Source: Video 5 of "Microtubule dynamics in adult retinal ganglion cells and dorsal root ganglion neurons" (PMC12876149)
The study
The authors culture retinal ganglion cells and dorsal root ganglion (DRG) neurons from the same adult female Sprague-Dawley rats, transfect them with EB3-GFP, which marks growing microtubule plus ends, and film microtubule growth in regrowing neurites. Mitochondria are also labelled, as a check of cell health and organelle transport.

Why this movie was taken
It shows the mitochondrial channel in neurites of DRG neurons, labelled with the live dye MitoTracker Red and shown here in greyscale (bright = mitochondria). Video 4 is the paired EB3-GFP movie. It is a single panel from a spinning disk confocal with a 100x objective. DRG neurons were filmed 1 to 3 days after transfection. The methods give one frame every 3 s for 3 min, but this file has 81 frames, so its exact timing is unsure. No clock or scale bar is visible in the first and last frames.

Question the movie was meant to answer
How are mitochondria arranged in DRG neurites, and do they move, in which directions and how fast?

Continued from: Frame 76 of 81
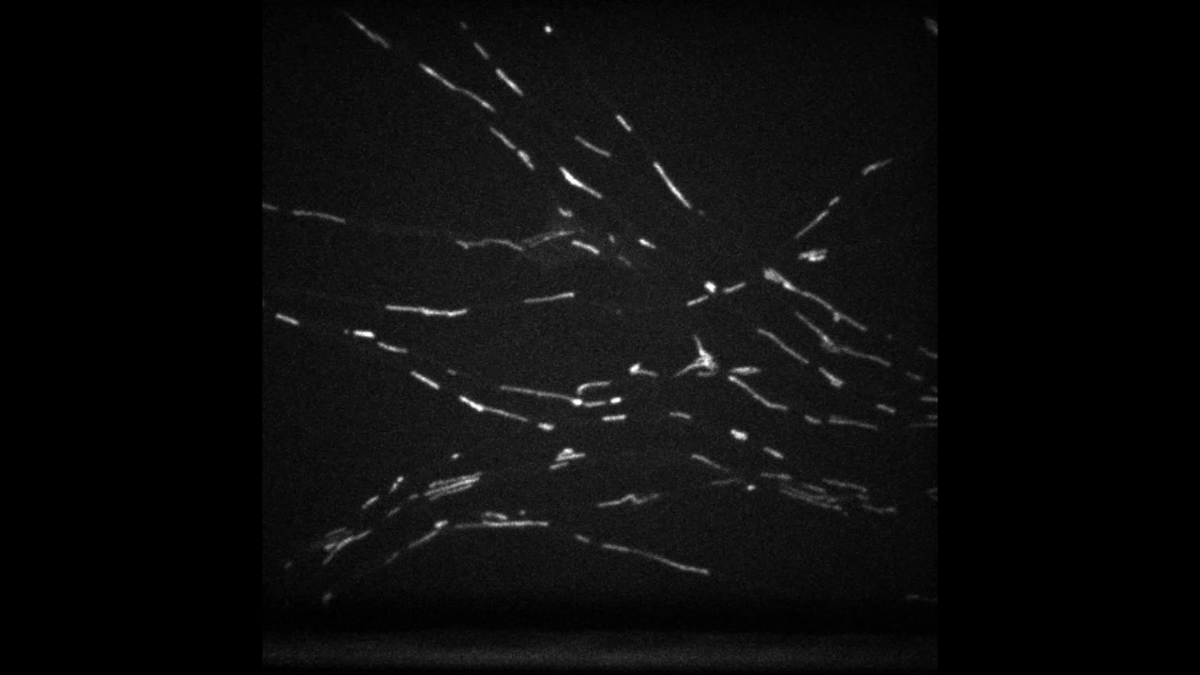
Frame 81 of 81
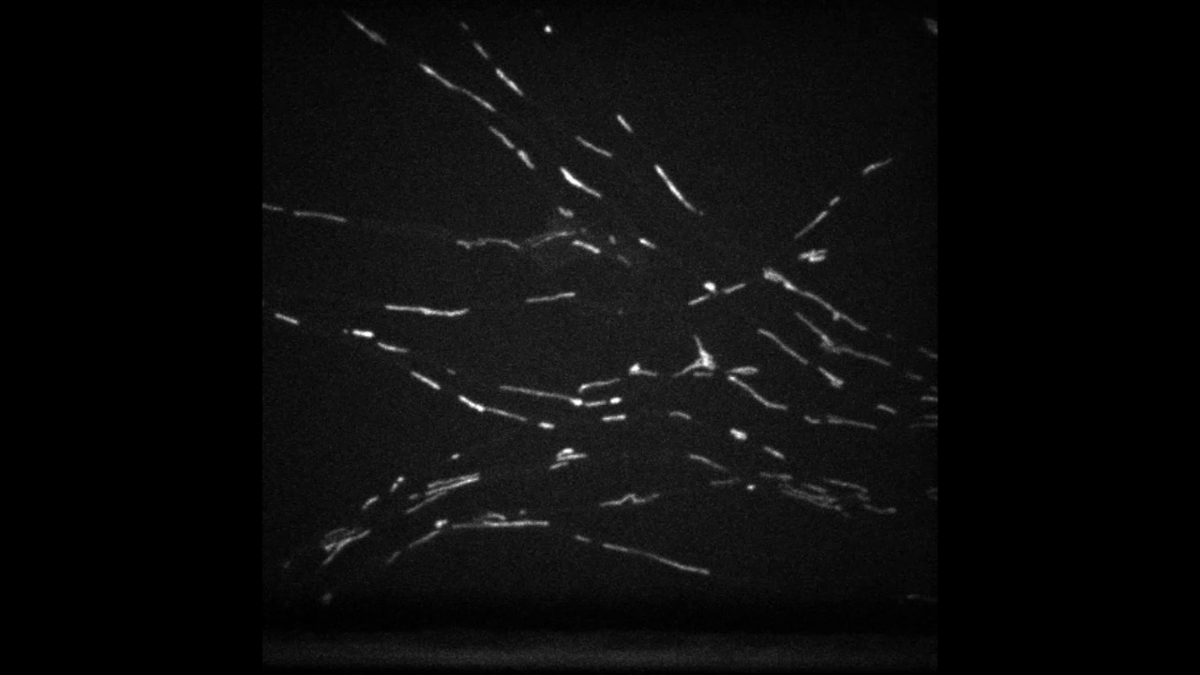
Motors are still moving a few mitochondria over short distances while most stay docked. A thin mitochondrion slides outward from the lower-left bundle, its tip advancing over successive frames, so the bundle remains a temporary stop. The short one that ran out ahead of it continues leftward and is no longer distinct by frame 80; it probably joined the next group, which brightens. At the arc's right, another thin one creeps leftward, matching earlier traffic there.

Near the centre, the curved mitochondrion extends its free tip toward the three-armed cluster and its hook opens, as expected if motors pull one end while the other is held. In the upper part of the network, a long rod's inner tip reaches the faint spot ahead; contact does not prove fusion.

Across the movie, mitochondria lie lengthwise, mostly docked, with a motile minority making fast runs, pauses, slow creep and reversals. Traffic is bidirectional overall but one-way along the lower arc. This channel alone cannot name those directions, but in the paired EB3-GFP movie of the same field most comets run leftward, so leftward is toward microtubule plus ends on most of these neurites. Lower-arc traffic is then plus-end-directed, probably anterograde, since DRG axons are plus-end-out in other work [PMC11850000]. Without a scale or certain timing, true speed remains unassigned.

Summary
Adult DRG neurons spread their mitochondria along regrowing neurites as separate rods that lie lengthwise and can supply ATP and buffer calcium locally. Most stay docked from frame 1 to 81 (about 4 min if frames are 3 s apart, which is unconfirmed). A minority move, most likely by kinesin and dynein on microtubules, although neither is labelled here. From frames 5 to 55, successive mitochondria travel leftward along the lower arc, pausing in docked groups and restarting, with fast runs near frames 26 to 28 and 45 to 54. A short rod on the left-hand tract goes the other way: it leaves a docked neighbour by frame 2, passes a dot at frame 13, rides along a long mitochondrion and, probably as the same organelle, runs to the three-armed cluster by frame 36. After frame 55, short extensions, slow creep and reversals dominate. End-to-end contacts often reopen, so stable fusion is not shown. Some gaps open, but movers sliding over docked organelles can mimic fusion and fission, so fission is also unproven. Retained dye suggests polarised mitochondria but does not prove it.

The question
Largely answered, except for speed. Arrangement is clear: separate rods lie end to end along neurites, with empty stretches between them, and some lie side by side in bundles (frames 1 and 81). Movement is also clear: a minority move in both directions, while visible long runs on the lower arc share one direction (frames 5 to 55). The paired EB3-GFP movie (Video 4) shows the same field and orients most neurites: about nine in ten comet tracks run leftward (146 of 165 traced). Lower-arc runs therefore head toward microtubule plus ends, and the short rod on the left-hand tract toward minus ends. DRG axons are plus-end-out in other work [PMC11850000], so these are probably anterograde and retrograde, although no cell body is in view and the upper tract gave too few comets to read. Speed is only relative: the short rod covers about its own length per frame in its fastest run (frames 33 to 36), roughly ten times the comets' advance per frame if both channels share one interval, while others creep for tens of frames. Without a scale and confirmed timing, no velocity follows.

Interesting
First, one end of a mitochondrion can lead. In the upper-left tract, one lengthens by about 75% between frames 41 and 51, its inner tip advancing toward the minus ends about four times as far as its outer end follows; it recoils partly at frame 65 and is still long at frame 81. Motors may pull one tip against a tether. Moderately sure; a sliding partner remains possible. Photoactivating matrix GFP in one organelle would decide, and depleting syntaphilin would test the tether.

Second, docked groups act as temporary stops in both directions: lower-arc cargo enters, pauses and leaves (frames 15 to 55), and the short rod passes several docked mitochondria (frames 13 to 33). They could mark branches, crowding or local calcium. Sure of the pauses, unsure of the cause. A membrane label and calcium imaging beside EB3-GFP could test this.

Third, a small piece comes away from the tip of the long left-hand mitochondrion by frame 6, jumps farther off at frames 26 to 27 and then barely moves. It could be a shed fragment or an independent small mitochondrion that had overlapped the tip. Low confidence in shedding; faster imaging with labelled Drp1 would help.

